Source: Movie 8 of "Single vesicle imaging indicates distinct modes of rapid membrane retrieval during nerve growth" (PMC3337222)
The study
The authors briefly label the surface membrane of single growth cones (the motile tips of growing axons) of cultured Xenopus laevis embryonic spinal neurons with a dye, and film how membrane is taken back into the cell during axon extension.

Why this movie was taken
It is one of the example recordings from the focal dye assay. One untreated growth cone on uncoated glass, single panel, greyscale confocal fluorescence. The signal is FM 5-95, a lipophilic dye that is far brighter in membrane than in solution; it washes off the surface quickly, while dye trapped in internalised membrane stays. It is puffed from a micropipette about 100 µm in front of the leading edge; the top arrow in the first frame marks the pipette side, and the pulse comes in the next frame. One frame per second; printed clock (min:s) from -00:01 to 00:27. Scale bar 5 µm. A yellow arrow and a blue arrowhead, added by the authors, are fixed pointers to regions of interest.

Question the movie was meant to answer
After the surface is labelled, where, when and in what form does dye-labelled membrane appear inside the growth cone, and how does the growth cone's shape change meanwhile?

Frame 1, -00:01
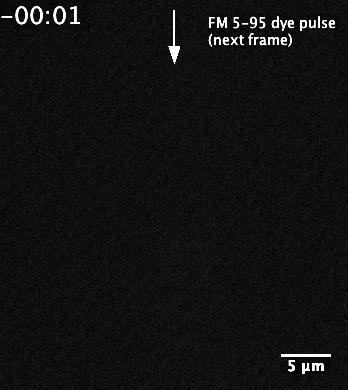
The growth cone of a Xenopus spinal neuron is the motile tip that lengthens the axon. Actin polymerisation pushes out filopodia and thin lamellipodia at its periphery, while microtubules deliver vesicles and organelles to its central domain. Extension needs new plasma membrane, supplied by exocytosis, yet growth cones also take surface membrane back. In other work this retrieval ranges from small clathrin-coated vesicles to larger compartments formed by macropinocytosis or bulk uptake, which recycle membrane and receptors and may adjust surface area and adhesion.

The experiment asks which of these routes operates here, and where. FM 5-95 will insert into the outer leaflet of the exposed membrane, arriving first at the leading edge, which faces the pipette. As the surface washes clear, only membrane that has pinched off, or is still folded deeply enough to hold dye, should stay bright.

At one second before the pulse, the growth cone carries no detectable label: the field holds only uniform noise, with no outline or puncta. The cell is presumably in place but invisible, so its shape cannot yet be judged. The dark baseline shows negligible autofluorescence and no previously loaded endosomes, so membrane signal appearing later can be attributed to this pulse.

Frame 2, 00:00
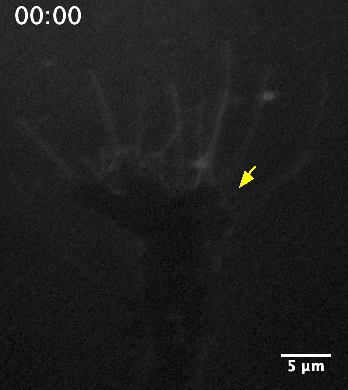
The growth cone's outer membrane is taking up its first dye, so its shape becomes visible: a fan of filopodia, the longest at least 10 µm, splays from a ruffled leading margin ahead of a broad axon shaft. FM 5-95 is partitioning into the outer leaflet within this one-second step. Filopodia and margin label most clearly, fitting dye arriving from the front and the high membrane-to-volume ratio of thin protrusions. The central domain and axon stand out as darker than the faintly brightened medium, because intact membrane keeps the dye out of the cytoplasm; only weak lines trace the axon's sides.

Two brighter spots stand out. One marks the place where two neighbouring front filopodia converge at their bases, so membrane is probably folded or pressed together there. The other, about 1 µm wide on an outer filopodium, could be a swelling, or a dye-binding particle stuck to the glass, since a small speck also lights up away from the cell. Neither can be called an endosome while the surface is still loading. The region at the authors' arrow, beside the leading margin, shows no distinct labelled compartment yet.

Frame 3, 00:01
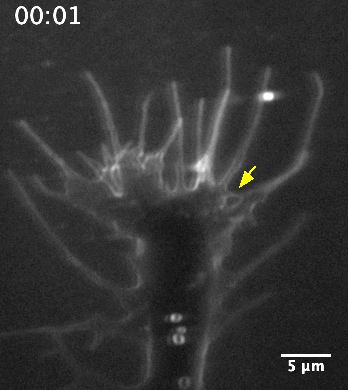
The growth cone's surface is now loading in earnest: FM 5-95 has spread from the leading margin back along the axon sides, so nearly the whole outline is lit, including lateral filopodia on the shaft that were invisible a second ago. The filopodia seen before hold nearly the same positions, so the added detail is mostly label arriving, not new growth. Between their bases, the leading membrane folds into scalloped edges and ruffles.

Just behind the authors' arrow, where the lamellar sheet below the front filopodia meets the sheet at the base of the outermost filopodium, a thin membrane outline forms a ring 1–2 µm across. It could be a pocket caught between two sheets whose edges are coming together, or a ruffle on one of them; either could lead to membrane uptake, but it may still be open to the outside. The central domain remains dark.

Ring-like granules about 1 µm wide appear within the axon shaft. Endocytosis and transport there within a second seem unlikely; they are probably yolk or lipid granules made visible by refracting the dye's light, though surface folds are possible.

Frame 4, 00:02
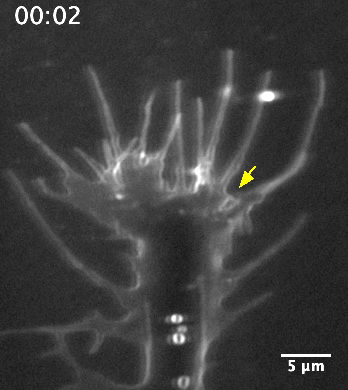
The growth cone's margin is now remodelling while its surface finishes loading. Thin lamellar sheets beside the shaft and between the filopodia glow as sheets rather than outlines, as expected where the labelled upper and lower membranes lie close together. The thicker central domain stays dark.

At the base of a filopodium on the side away from the arrow, the deep U-shaped fold seen a second ago has largely lost its arms, leaving a compact bright spot of about 1 µm at its inner end. The fold has probably collapsed, perhaps pinching off its tip, which makes this spot the first candidate for internalised membrane. With the surface still labelled, a closed vesicle cannot be told from a tight fold.

Behind the arrow, the ring between the two lamellar sheets narrows and its rim brightens, consistent with their edges drawing together but not proof of scission. A small ring also becomes distinct at another filopodium's base. The shaft granules brighten in place, which still fits refraction better than transport.

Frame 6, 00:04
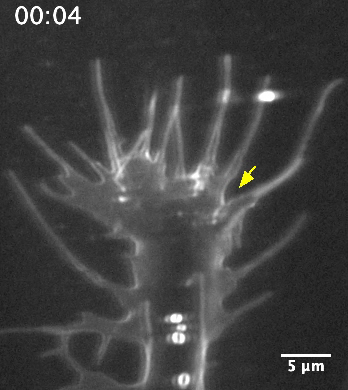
The growth cone is closing the gap between two lamellar sheets behind the arrow. The ring there collapses within a second into a bright spot, which then becomes a short beaded line running inward from the cleft between two filopodia. A line in that place and direction fits a seam where the two sheets have met edge to edge, with their doubled membrane holding more dye. It is a plausible place for vesicles to pinch off, although it still meets the labelled margin.

Compaction alone does not prove uptake: the small ring at another filopodium's base also condensed, but now forms a curved fold continuous with the margin. By contrast, the compact spot on the opposite side stays separate and bright, strengthening its candidacy as internalised membrane.

Meanwhile, one front filopodium has vanished as a separate process, probably by swinging against its now doubled-looking neighbour. Their shared base holds the brightest patch on the margin, so filopodial contact may also be folding membrane there. A lamellar veil appears to fill the nearby scallops. The outermost filopodium sweeps outward. The central domain is less dark, probably because dye has reached membrane above and below it.

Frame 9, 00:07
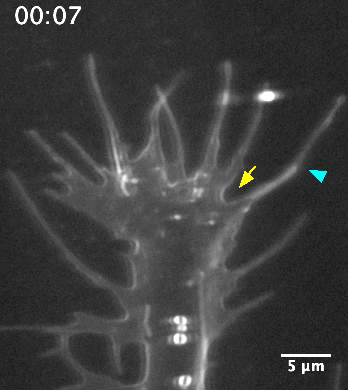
The growth cone now seems to be separating surface membrane into internal compartments at places where its own edges touched. Behind the arrow, the beaded seam still reached the cleft at 00:05. By 00:06 its inner end stood alone, and by 00:07 small bright spots lie about 2 µm inside a smooth, rounded cleft. Scission along a contact between two lamellar sheets, leaving several submicron vesicles, is the likeliest reading, since FM 5-95 persists there while the surface dims as dye washes off. The bright patch at the base of the two joined front filopodia divides in the same way: by 00:07 one part remains a thin line along the margin, while a spot of about 1 µm stands just behind it. A further spot in the central domain brightens nearly in place, so it may have come into focus rather than just formed.

Not every fold is taken in: the curved fold at a front filopodium's base opens into a smooth veil. The compact spot opposite the arrow is met at 00:05 by a line from a filopodium's base, and the two now form one curved, branched structure, so whether it is sealed is open.

Two front filopodia swing until they cross. The outermost, now marked by the arrowhead at its bend, begins to straighten; its inner part forms a bright rod ending sharply at the bend.

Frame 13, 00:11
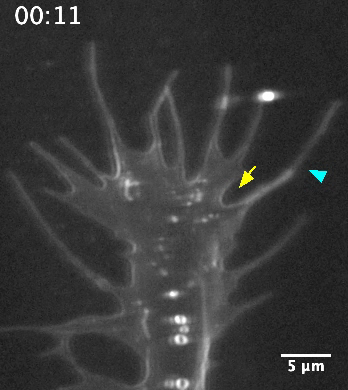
The growth cone is now holding dye in discrete compartments as its surface keeps dimming, the behaviour expected of internalised membrane. Behind the arrow and behind the joined front filopodia, label resolves into small spots inside a stable margin, with no visible link to it, which strengthens the case for scission. The branched cluster opposite, about 2 µm across, keeps its label too, close beside a filopodium's base; a narrow connection to the surface there cannot be excluded.

From 00:08 faint, submicron puncta appear in the central domain, some 6–9 µm behind the leading margin. None is seen travelling there, so local uptake, or vesicles drifting into focus, is likelier than transport. A much brighter spot appears at 00:08 ahead of the shaft granules and peaks by 00:10. The granules were visible from the first seconds, whereas this spot lights up in place while the surface is already fading, so it is more likely a central endocytic compartment than a granule refracting surface light, although entry into focus is possible.

Meanwhile the longest front filopodium extends steadily by about 1.2 µm, and veils fill the gaps between other front filopodia, presumably by actin assembly. The arrowhead filopodium goes the other way: the outer end of its bright rod shifts inward by about half a micrometre. Protrusion and retrieval thus run side by side.

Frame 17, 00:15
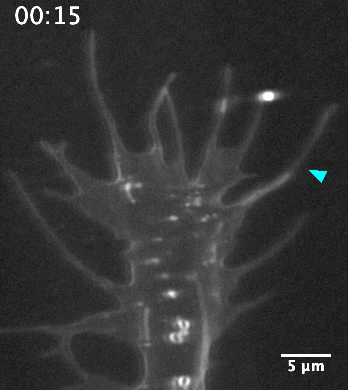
The growth cone is keeping its internalised membrane near where it formed while parts of its edge go on protruding. The spots inside the cleft and the branched cluster opposite stay bright and shift by less than half a micrometre as the surface dims further, so neither is being carried quickly toward the axon. Their sideways smearing matches that of the shaft granules, so apparent rows are a poor guide to vesicle number or shape.

The fainter puncta in the central domain are more restless, shifting by up to about 1 µm and regrouping. One patch becomes an oblique streak at 00:14, then a brighter elongated spot. This supports small mobile endosomes, though vesicles entering focus remain possible.

The longest filopodium gains about another 1 µm, and a veil between two front filopodia advances, presumably by actin assembly. From the corner of that veil a short spike grows across the mouth of the cleft toward the arrowhead filopodium, with no new uptake visible there. That filopodium's bright rod continues inward, by about 0.4 µm. Two lateral filopodia coalesce into one fork-tipped process between 00:12 and 00:13, probably by swinging together, since polymerisation could hardly fill that gap in a second.

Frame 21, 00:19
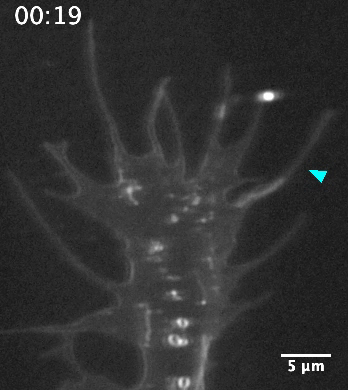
The growth cone is regrouping its internalised membrane in the central domain rather than clearing it. Two faint patches there change shape from second to second, then gather by 00:19 into one brighter cluster over 1 µm wide, slightly ahead of where the rear patch lay. Small endosomes clustering, perhaps on microtubules, would explain this, although vesicles drifting into focus could too; fusion cannot be resolved. The labelled spots behind the cleft barely move, so no rapid export toward the axon is evident. A thin strand links the branched cluster opposite with the filopodium's base beside it, so that cluster may not be fully sealed.

At one side of the shaft, about 3 µm of a faint membrane line disappears between 00:18 and 00:19, and a compact spot shines at the end of the part that remains. A surface fold may have flattened or pinched off, or merely left focus. The bright compartment ahead of the shaft granules dims and turns crescent-shaped, while the granules keep their rings.

At the mouth of the cleft, the spike from the veil now reaches the arrowhead filopodium and encloses a dark pocket, a second contact between the growth cone's own protrusions. That filopodium's tip and its bright rod both move inward by nearly 1 µm, so the whole process is being drawn in, while the longest filopodium gains another 1 µm or so.

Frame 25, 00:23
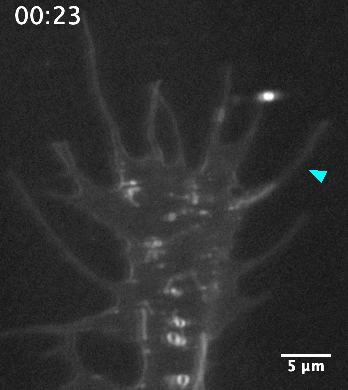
The growth cone's rear central domain is now drawing labelled membrane into thin strands. The compartment ahead of the shaft granules sprouts a short hook at 00:22, which by 00:23 is an arc roughly 3 µm long reaching toward a line near the side of the shaft. A fainter oblique streak appears in front of it. Endosomes pulled into tubules by microtubule motors could do this. A surface fold entering focus could look the same.

The compact spot beside the shaft advances about 1.5 µm by 00:21, then stalls and dims. That speed suits motor transport, though a shifting fold remains possible. The labelled spots behind the cleft stay put. Beside the branched cluster opposite, a new bright spot lights up at 00:20 on the end of a short strand from the filopodium's base, so uptake or folding continues at that site.

At the margin, the pocket enclosed between the veil and the arrowhead filopodium shrinks from roughly 2 µm to under 1 µm as its walls close together, without a proven internal vesicle. The inner end of that filopodium's bright rod slips just inside the growth cone. Its tip and the rod's outer end each withdraw about 1 µm while the longest filopodium still lengthens slightly, so protrusion and retraction are local.

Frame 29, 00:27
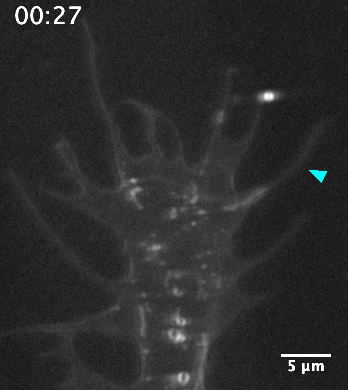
The growth cone ends the recording with dye-labelled membrane in discrete compartments, mostly near where they first appeared, and with its central membrane still rearranging. The arc in the rear central domain seems to reach the line near the shaft's side at 00:26, then looks broken and beaded by 00:27, while its parent spot has shrunk. The oblique streak fades to faint dots. Tubules breaking into vesicles would explain both, but focus drift could too. The labelled spots behind the cleft and the branched cluster opposite remain within about 0.5 µm of their places, and the newer spot beside that cluster now looks separate from its strand.

The pocket at the arrowhead filopodium's base is gone by 00:24: the veil's edge has joined the filopodium and runs smoothly to it, with no new vesicle resolved where the pocket was. This contact therefore removes a gap in the margin without demonstrable uptake. The filopodium's bright rod moves inward by about another 1 µm, its inner end now lying roughly 1 µm inside the growth cone, as if the filopodium's root is being drawn into the cell.

A central front filopodium buckles and curls toward the longest one between 00:25 and 00:27, and the longest bends near its tip and stops gaining length. Thus labelled compartments near the margin formed within seconds, alongside protrusion, without visible export down the axon.

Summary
The growth cone extends actin-driven filopodia and veils while folding in surface membrane, mainly where its own protrusions touch. FM 5-95 labels the exposed surface, then fades from it, so label that persists in discrete structures marks membrane probably sealed inside. No label is visible at -00:01. The margin lights up at 00:00 and the shaft follows by 00:02. Behind the authors' arrow, two lamellar sheets close on each other from 00:02 to 00:05, and by 00:07 their seam has broken into small spots inside a smooth cleft. At the base of two front filopodia that swing together by 00:04, a bright patch sheds a separate spot by 00:07. A branched cluster forms at another filopodium's base, where a further spot appears at 00:20. Fainter puncta appear in the central domain from 00:08, regroup by 00:19, and a bright compartment there seems to form and break a thin strand between 00:22 and 00:27.

Meanwhile, the longest filopodium gains about 5 µm by 00:22, then bends and stalls. Veils advance, other filopodia swing or cross, and the arrowhead filopodium is drawn inward. The shaft granules hardly move, so no net axon advance is evident.

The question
The movie answers this partly. *Where and when:* persistent label appears chiefly at contact sites near the leading margin and at filopodium bases within about 7 s of the pulse (00:02–00:07), then as puncta farther back (00:08–00:27). *Form:* groups of submicron spots and irregular clusters 1–2 µm across, with vesicles or tubules behind; the clusters may be packed small vesicles, so bulk uptake is not shown. Between 00:07 and 00:27 the lamella's signal above the medium falls by more than half, but the spots behind the cleft lose less than a fifth, supporting retention. *Shape:* protrusion, veil advance and filopodial retraction continue throughout (00:07, 00:19, 00:27). Contact does not always yield uptake: a pocket enclosed near the arrowhead filopodium by 00:19 is gone by 00:24 without a resolved vesicle. Scission is inferred from dye retention, not seen, and the branched cluster may stay joined to the surface. One focal plane cannot exclude deep folds or vesicles drifting into focus, and clathrin-sized vesicles would be unresolved individually. The molecular route remains unknown.

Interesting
1. The bright rod, about 5 µm long, in the arrowhead filopodium moves inward at nearly 0.2 µm/s, and the filopodium's tip retreats with it, keeping about 8.5 µm ahead of the rod's outer end. The rod therefore does not slide along the filopodium; the whole process is hauled in, probably by retrograde actin flow that tip assembly no longer offsets, and the rod's inner end enters the growth cone. I am confident of the shared movement, but unsure whether the rod is an internal tubule or a thicker stretch of surface. An actin flow marker and a membrane-impermeant quencher would test both.

2. A swelling on a front filopodium drifts inward by about 2.5 µm between 00:02 and 00:27, nearer 0.1 µm/s, although its neighbour's bright spot stays fixed. The swelling may ride retrograde flow, while the fixed spot is probably a particle stuck to the glass. I am moderately sure. Actin speckle imaging and myosin II inhibition would test coupling to flow.

3. Labelled compartments form where sheets or filopodia of the same growth cone touch, yet a later contact closes its pocket with none resolved. Contact may trigger uptake only when enough membrane is folded or surface dye is still plentiful; by 00:24 the surface had dimmed. The association is clear in two places, but the cause is a guess. Repeating the pulse just before a contact, with actin assembly blocked in parallel, would test it.

